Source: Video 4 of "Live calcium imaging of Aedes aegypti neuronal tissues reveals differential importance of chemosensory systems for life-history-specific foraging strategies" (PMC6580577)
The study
The authors made a transgenic Aedes aegypti strain carrying the calcium indicator GCaMP6s under the polyubiquitin promoter, chosen for broad expression in nearly all tissues and stages. They use it to image calcium in nerve and muscle tissue of living adults and larvae, and combine this with behaviour tests.

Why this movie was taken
It is part of the first tests of the sensor in larvae, whose cuticle is transparent, so no dissection is needed. One whole second-instar (L2) larva, GCaMP6s in a wild-type background, is filmed on a Leica SP5 confocal microscope with a 5x objective. Green is GCaMP6s, brighter when calcium rises. By the methods, such larvae lay ventral side down on double-sided tape, out of water, wetted at times with a brush; at least 15 s of inactivity was recorded, then 35 s more. Whether and when a stimulus was given in this movie is not clear. Single panel; no clock, scale bar or labels in the frames seen.

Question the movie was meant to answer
Can calcium changes be seen in an intact living larva, and if so, where in the body and when?

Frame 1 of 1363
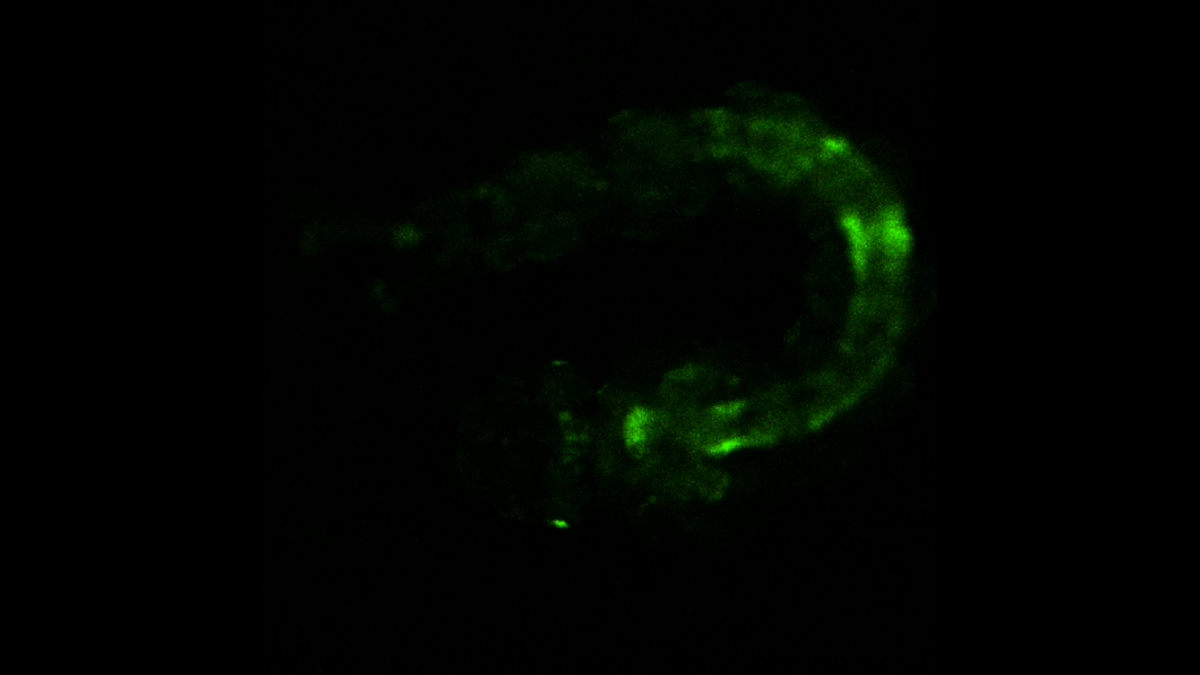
This is a whole, living second-instar *Aedes aegypti* larva: a head with mouthparts, a fused thorax, a segmented abdomen, and a tail that bears the breathing siphon and anal segment. A long gut runs through the body, surrounded by segmental body-wall muscle and a ventral nerve cord. In insects generally, motor neurons depolarise muscle, calcium enters and is released from internal stores, and the fibres shorten; waves of such activity bend the trunk or move gut contents. GCaMP6s in nearly all tissues should brighten with these rises, so the movie asks where and when they occur without dissection.

The larva now lies bent into a C, its broad, dim head and thorax near one end and its tapering tail at the other. GCaMP6s signal is patchy: strongest at the front of the thorax, in paired elongated strips behind it, and in paired patches at mid-abdomen, while the posterior abdomen is faint. The strips and patches could be gut wall, including the cardia or gastric caeca, or longitudinal muscle. The two small bright spots on opposite sides of the head may be larval eyes or autofluorescent cuticle. One frame cannot separate high calcium from strong expression, thick tissue or focus, so this is a baseline, not yet evidence of activity.

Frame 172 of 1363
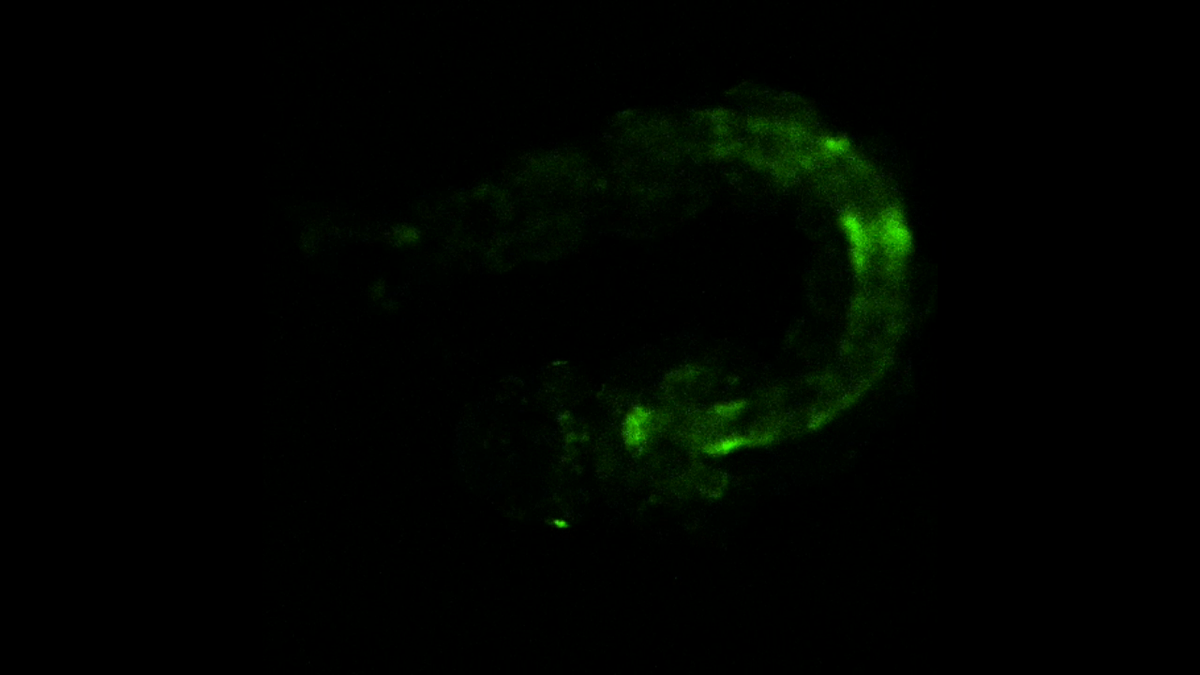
The larva stays at rest: it holds the same C-shaped bend, with no segment shortening and no contraction wave passing along the trunk or gut in the frames sampled. GCaMP6s signal is equally steady. The front of the thorax, the paired strips behind it and the paired mid-abdominal patches keep their shape, place and brightness to within frame-to-frame flicker, and the posterior abdomen stays faint.

This steadiness suggests that the bright patches mark tissue with strong expression, greater thickness or a sustained calcium level, rather than a burst of activity caught at the start. In muscle, calcium is normally pumped back into internal stores soon after a contraction, so a phasically active fibre should brighten and fade. The held curve is therefore probably a resting posture, or one imposed by the tape, although weak tonic muscle activity cannot be excluded. A brief or small transient between sampled frames could also be missed.

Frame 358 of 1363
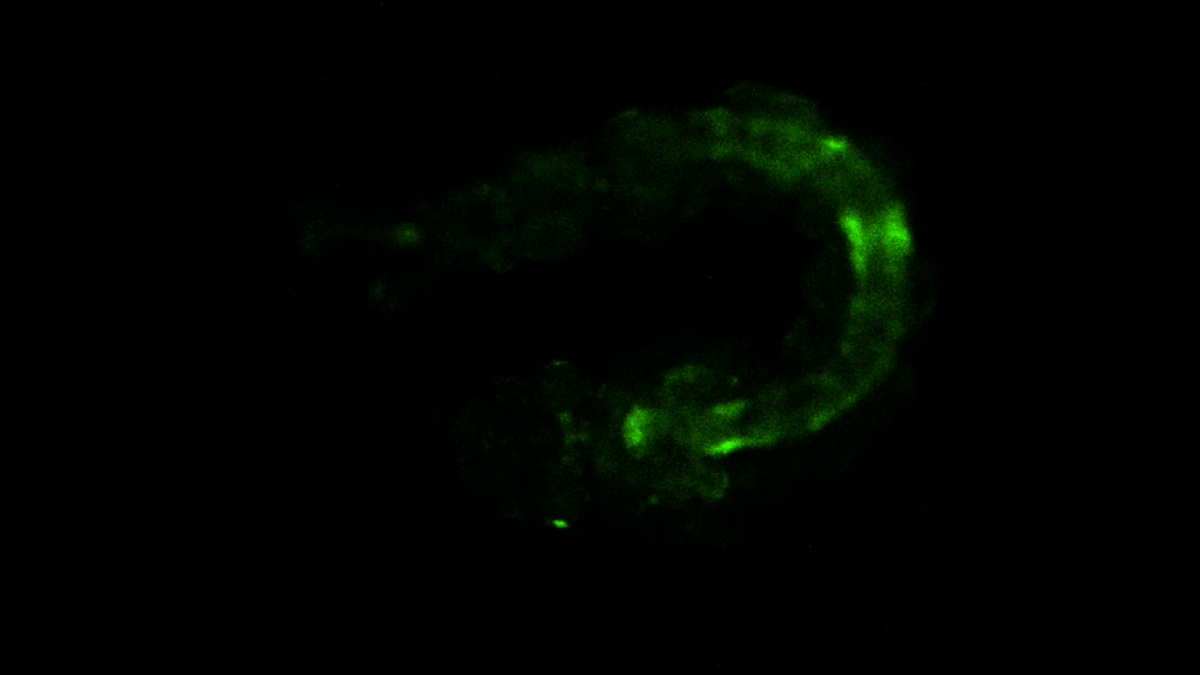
The larva remains inactive: its trunk keeps the same bend, no segment shortens, and GCaMP6s in the front of the thorax, the paired strips behind it and the paired mid-abdominal patches stays constant apart from flicker. Slight differences in the faint posterior abdomen are no larger than noise, so they are not evidence of a calcium wave.

The longer quiet period strengthens the view that the bright patches reflect stable expression, tissue thickness or sustained resting calcium. If they are gut wall, no contraction large enough to reshape them is visible here. The unchanged brightness also argues against marked bleaching or a slow calcium build-up in a larva held out of water, giving a steady baseline for judging any later rise. Activity in small neurons or thin muscle fibres could still be hidden at this low magnification, so a quiet signal does not mean a silent nervous system.

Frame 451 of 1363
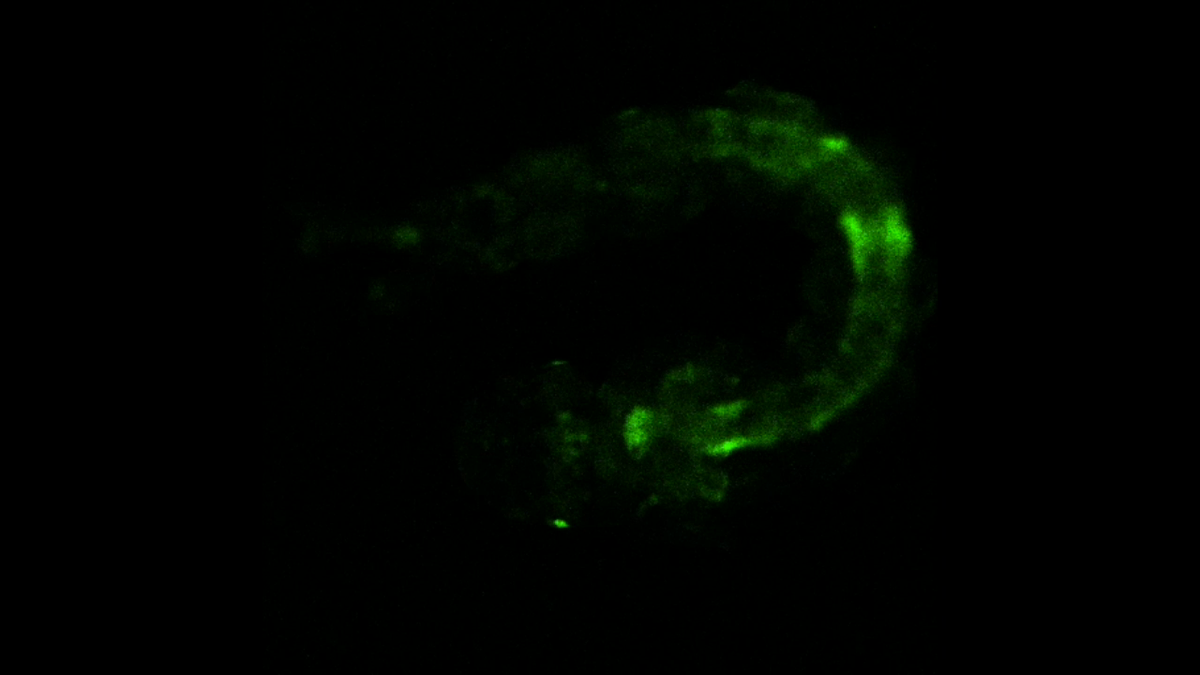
The larva's trunk stays quiet, but muscle or other soft tissue in the midline of the head probably becomes active at the end of the interval. GCaMP6s in the faint tissue between the two lateral head spots holds level through the preceding images, then rises by about 30% in a single image and spreads from a narrow pattern into a broader cluster. The lateral spots do not move, so the head capsule is still while tissue inside it changes. A small contraction of pharyngeal or other head muscle, with its calcium rise, would do this, though a slight change of depth through the focal plane could look similar.

The gain is far above the resting flicker of 1–2% for this region, but it rests on one image, so it remains tentative. The front-thoracic patch changes only marginally in outline. The thoracic strips, mid-abdominal patches and rear abdomen stay level and no wave runs along the trunk, which extends the resting baseline for those tissues.

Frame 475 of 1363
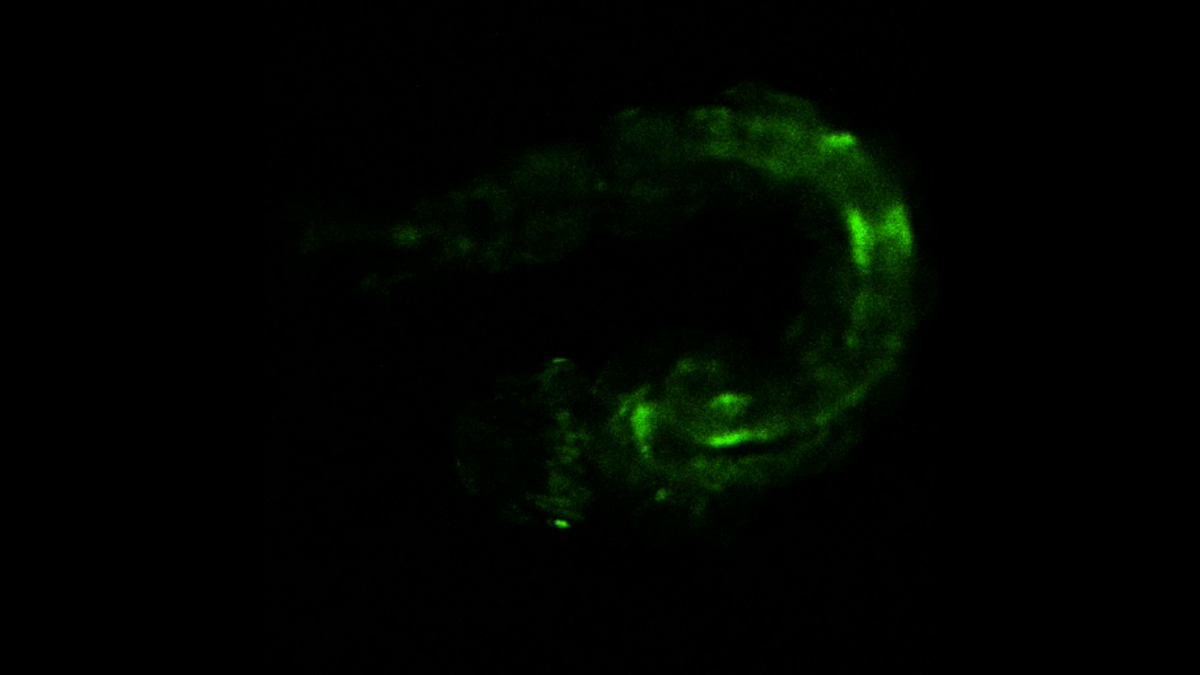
The larva leaves its resting state: muscle in the head and along the outer flank of the thorax probably contracts, and its calcium rise comes with movement of the internal tissues. GCaMP6s rises more than twofold in streaky fibres beside one lateral head spot, less beside the other, and by about three quarters in a faint band along the outer side of the thorax. Summed over the whole larva the signal gains about 13%, so tissue sliding from place to place cannot explain it all, although fibres moving into focus may add to it.

The internal tissues shift while the head capsule and overall C-bend hold. The front-thoracic patch narrows and lengthens, the paired strips move toward the inside of the bend, and a dark gap opens between the outer strip and the brightening band. The mid-abdominal patches reshape without gaining total signal and the anal segment shifts slightly. Body-wall contraction pressing on the body fluid and gut would do this. The strips sliding past the outer band suggest gut or another internal organ, but do not prove it. The rear abdomen hardly brightens, so activity appears first in the front of the body.

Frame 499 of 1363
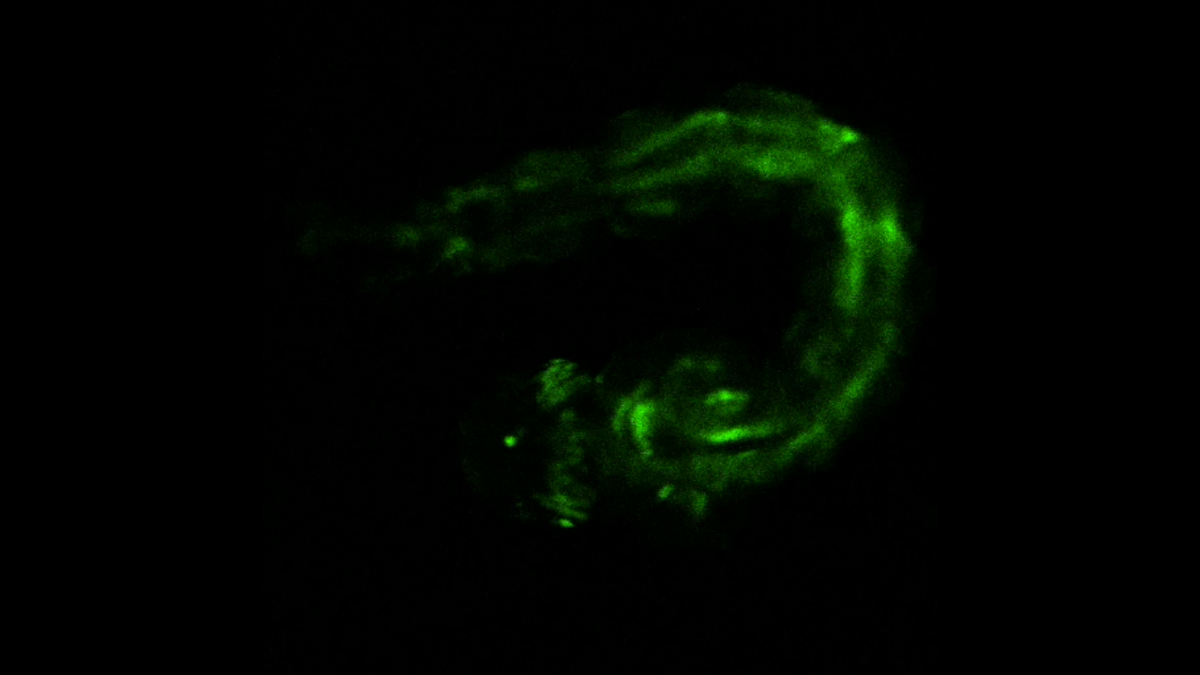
The larva's calcium rise spreads into the abdomen and now covers much of the body. GCaMP6s nearly doubles in long bands on both sides of the abdomen and reaches into the faint posterior segments, while the C-bend barely changes. The gain comes with little matching loss alongside, so most of it is a true rise and not tissue sliding into place. Bands running lengthwise through several segments fit longitudinal body-wall muscle, probably driven by motor neurons. Activity on both sides could stiffen the trunk with little bending; in crawling fly larvae, too, left and right sides of a segment contract together (PMC3616270).

Paired, streaky bundles at the back of the head brighten to about four or five times rest, which fits active head muscle, probably serving mouthparts or feeding brushes. A compact spot near the front of the head appears and remains unidentified. The thoracic strips change little, so their brightness is still best explained by stable expression or thickness. The abdomen brightens one image after the head and outer thorax, which suggests spread toward the tail, but one image step cannot separate a travelling wave from nearly simultaneous recruitment.

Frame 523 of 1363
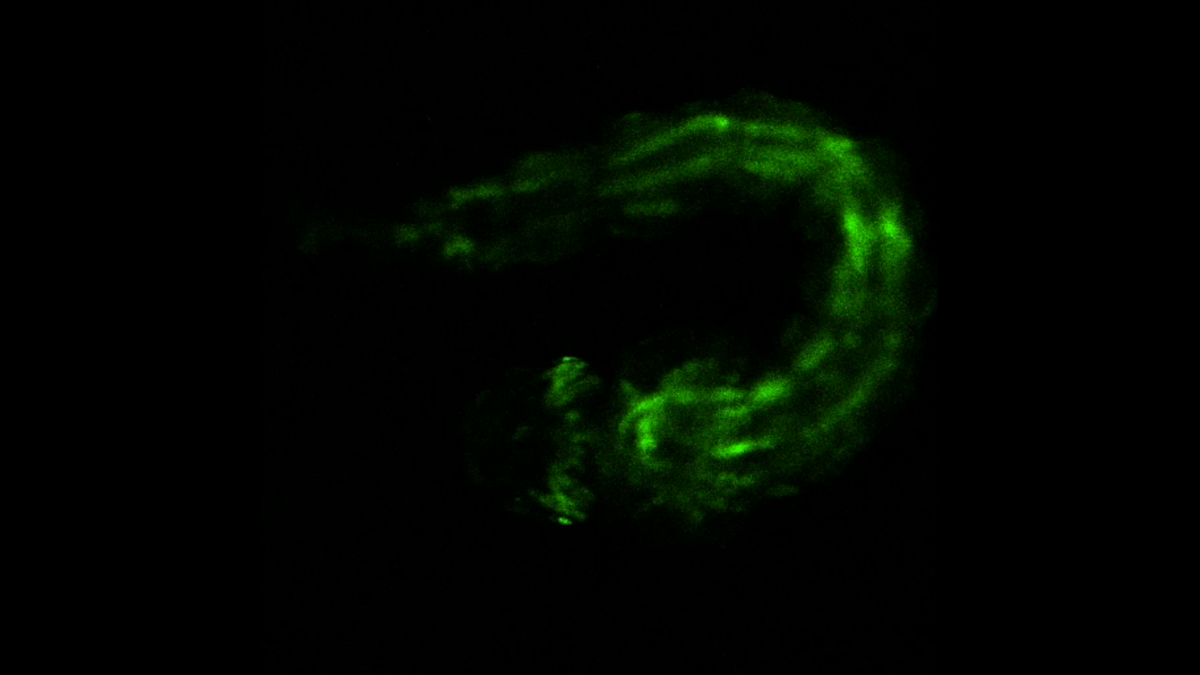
The larva's activity now extends into the inner side of the thorax and front abdomen, while GCaMP6s in the abdominal bands further back stays high. A chain of blocks along the inside of the bend brightens to more than twice its resting level, continuous with the front-thoracic patch. The blocks are separated by dim gaps, which fits segmental longitudinal muscle. The outer flank keeps its total signal but loses its sharp line and becomes broader. Greater inner-side drive would tend to tighten the curve, but the C-bend barely changes, perhaps because the tape or the still-active outer side resists it. The thoracic strips also shift and the dark gap beside the outer strip fills in, so fibres rolling into focus could account for part of the gain.

The head bundles brighten slightly further, consistent with sustained activity. The compact head spot vanishes after a single image, through either falling calcium or loss of focus. The anal segment, normally a faint spot beside the tail, disappears from its resting place, probably pulled aside or tilted out of focus by the contracting rear muscles. Each image is held for about 23 frames of the file, so events cannot be timed more finely than one image.

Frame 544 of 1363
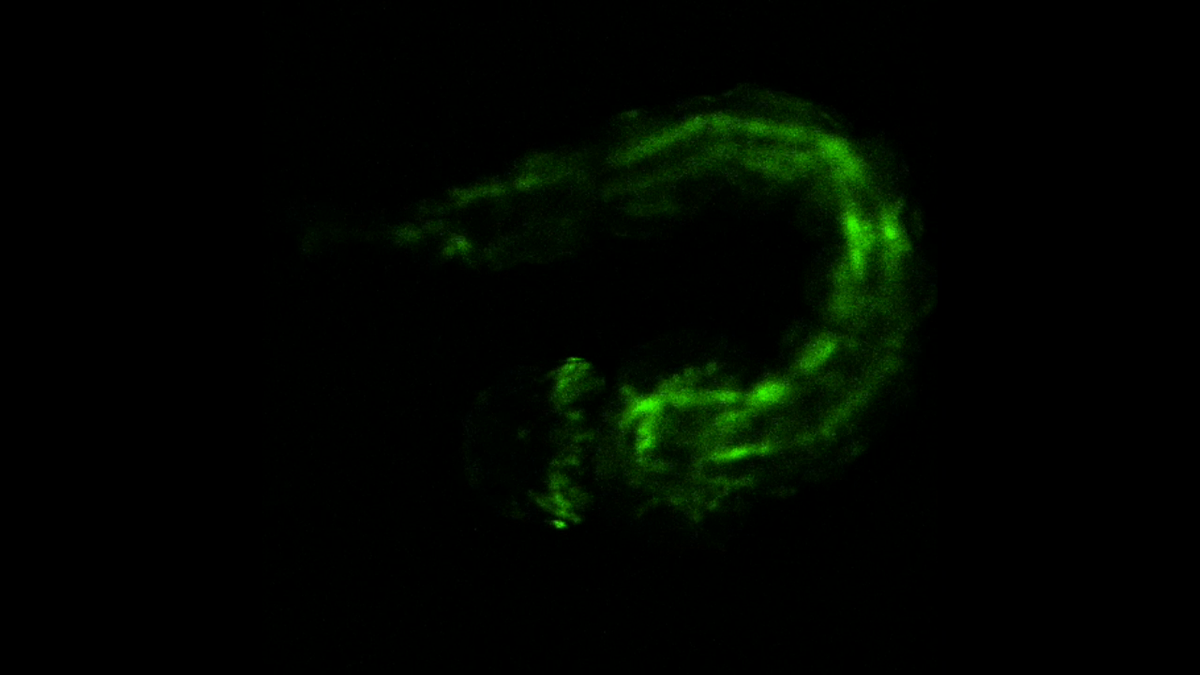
The larva's activity is now weighted toward the inner side of the thorax and front abdomen, while muscle on the outer thoracic flank and in the inner abdomen further back is losing calcium. GCaMP6s in the inner segmental blocks climbs to nearly three times rest with almost no displacement of the blocks, which favours a true calcium rise over fibres rolling into focus. The blocks do not visibly shorten, so any contraction may be nearly isometric, held by the tape or by opposing muscle.

In the mid-to-rear abdomen the inner lengthwise bands fade while the outer band persists, broader and more even. The outer flank of the thorax and front abdomen falls by about a tenth. Calcium pumped back into internal stores would dim fibres this way, as would a slight roll. Different bundles are therefore out of step, with fading both behind the rising blocks and across from them. Because the head and outer thorax had brightened before the abdomen, this is not a simple headward wave. The head bundles shift slightly and stay bright, and the whole-larva signal is at its peak, about 60% above rest.

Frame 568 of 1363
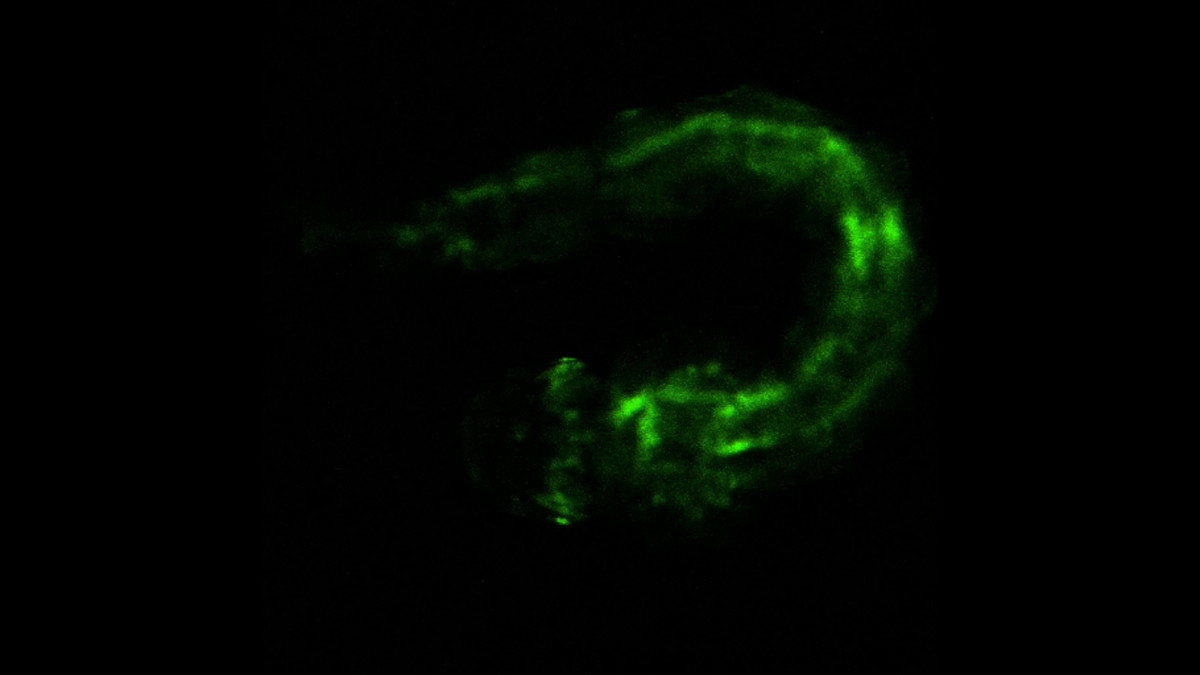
The larva's muscles begin to relax over much of the body. GCaMP6s in the paired head bundles falls by about a fifth, the inner blocks of the front abdomen drop clearly, and the outer thoracic flank and the inner bands of the rear abdomen continue to fade, so the whole-larva signal turns downward for the first time. The rearmost bright block dims, and the one ahead of it becomes longer, narrower and less intense. Dimming with lengthening fits a fibre clearing its calcium and letting go, though a slight roll through focus could do the same. The outer band of the mid-to-rear abdomen still keeps its signal.

The front thorax does not follow. Its corner stays bright and resolves into two distinct limbs, which could be muscle bundles meeting at an angle. The headward limb reaches its brightest here but also slides toward the head, and the signal of the region as a whole barely changes, so displacement explains much of it and late local contraction may add to it. Because the head dims together with the abdomen, the fading shows no clear travelling order. The C-bend holds.

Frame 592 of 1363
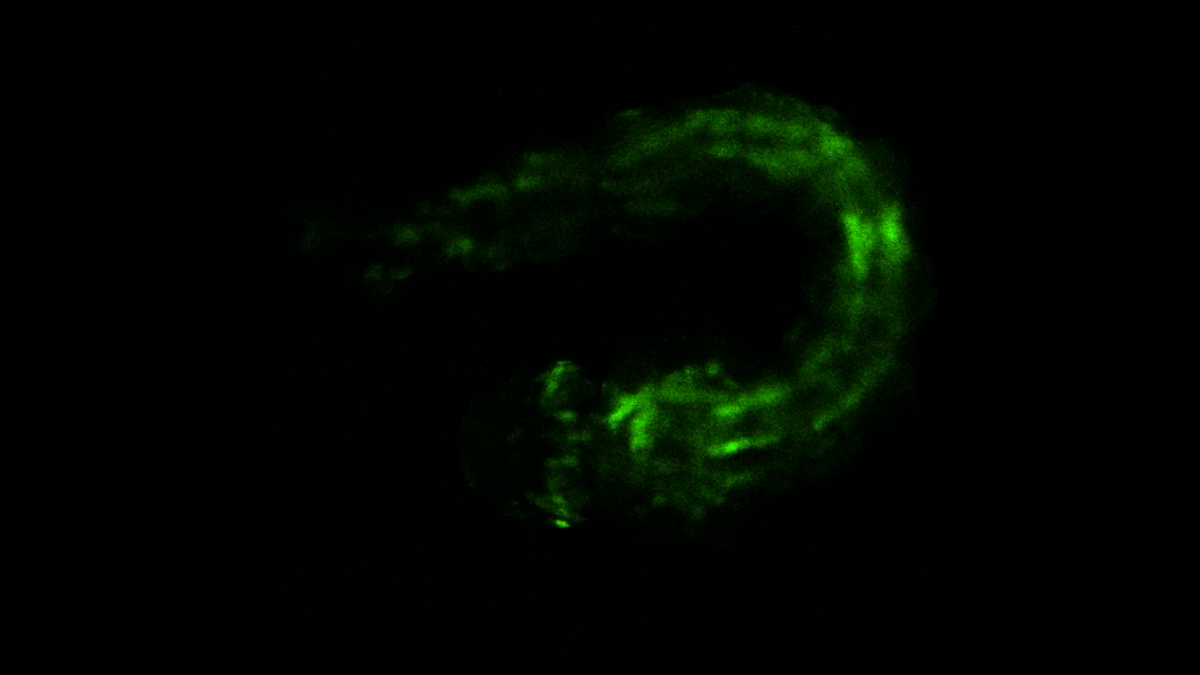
The larva's relaxation continues and now includes the outer abdominal muscle. In the mid-to-rear abdomen the long outer band loses its even GCaMP6s signal and breaks into shorter streaks. Parallel inner streaks become easier to tell apart, but they too are dimmer than before, so this is not a hand-over of activity to the inner fibres; they stand out because the glow around them has fallen, perhaps helped by a small roll. Head bundles, inner blocks and rear bands lose signal as well, and the whole-larva excess falls by about a fifth in this step. Calcium pumping combined with slow sensor decay fits a decline shared by so many fibres.

In the thorax, the angled bundles shift headward and the inner blocks draw into a longer streak without clearly brightening, so movement explains them best. The anal segment reappears beside the tail at its resting place, brighter than at rest. The muscles that displaced it have probably let go, and its own fibres may still carry extra calcium. The paired mid-abdominal patches stay bright and fixed, again favouring stable expression or sustained calcium.

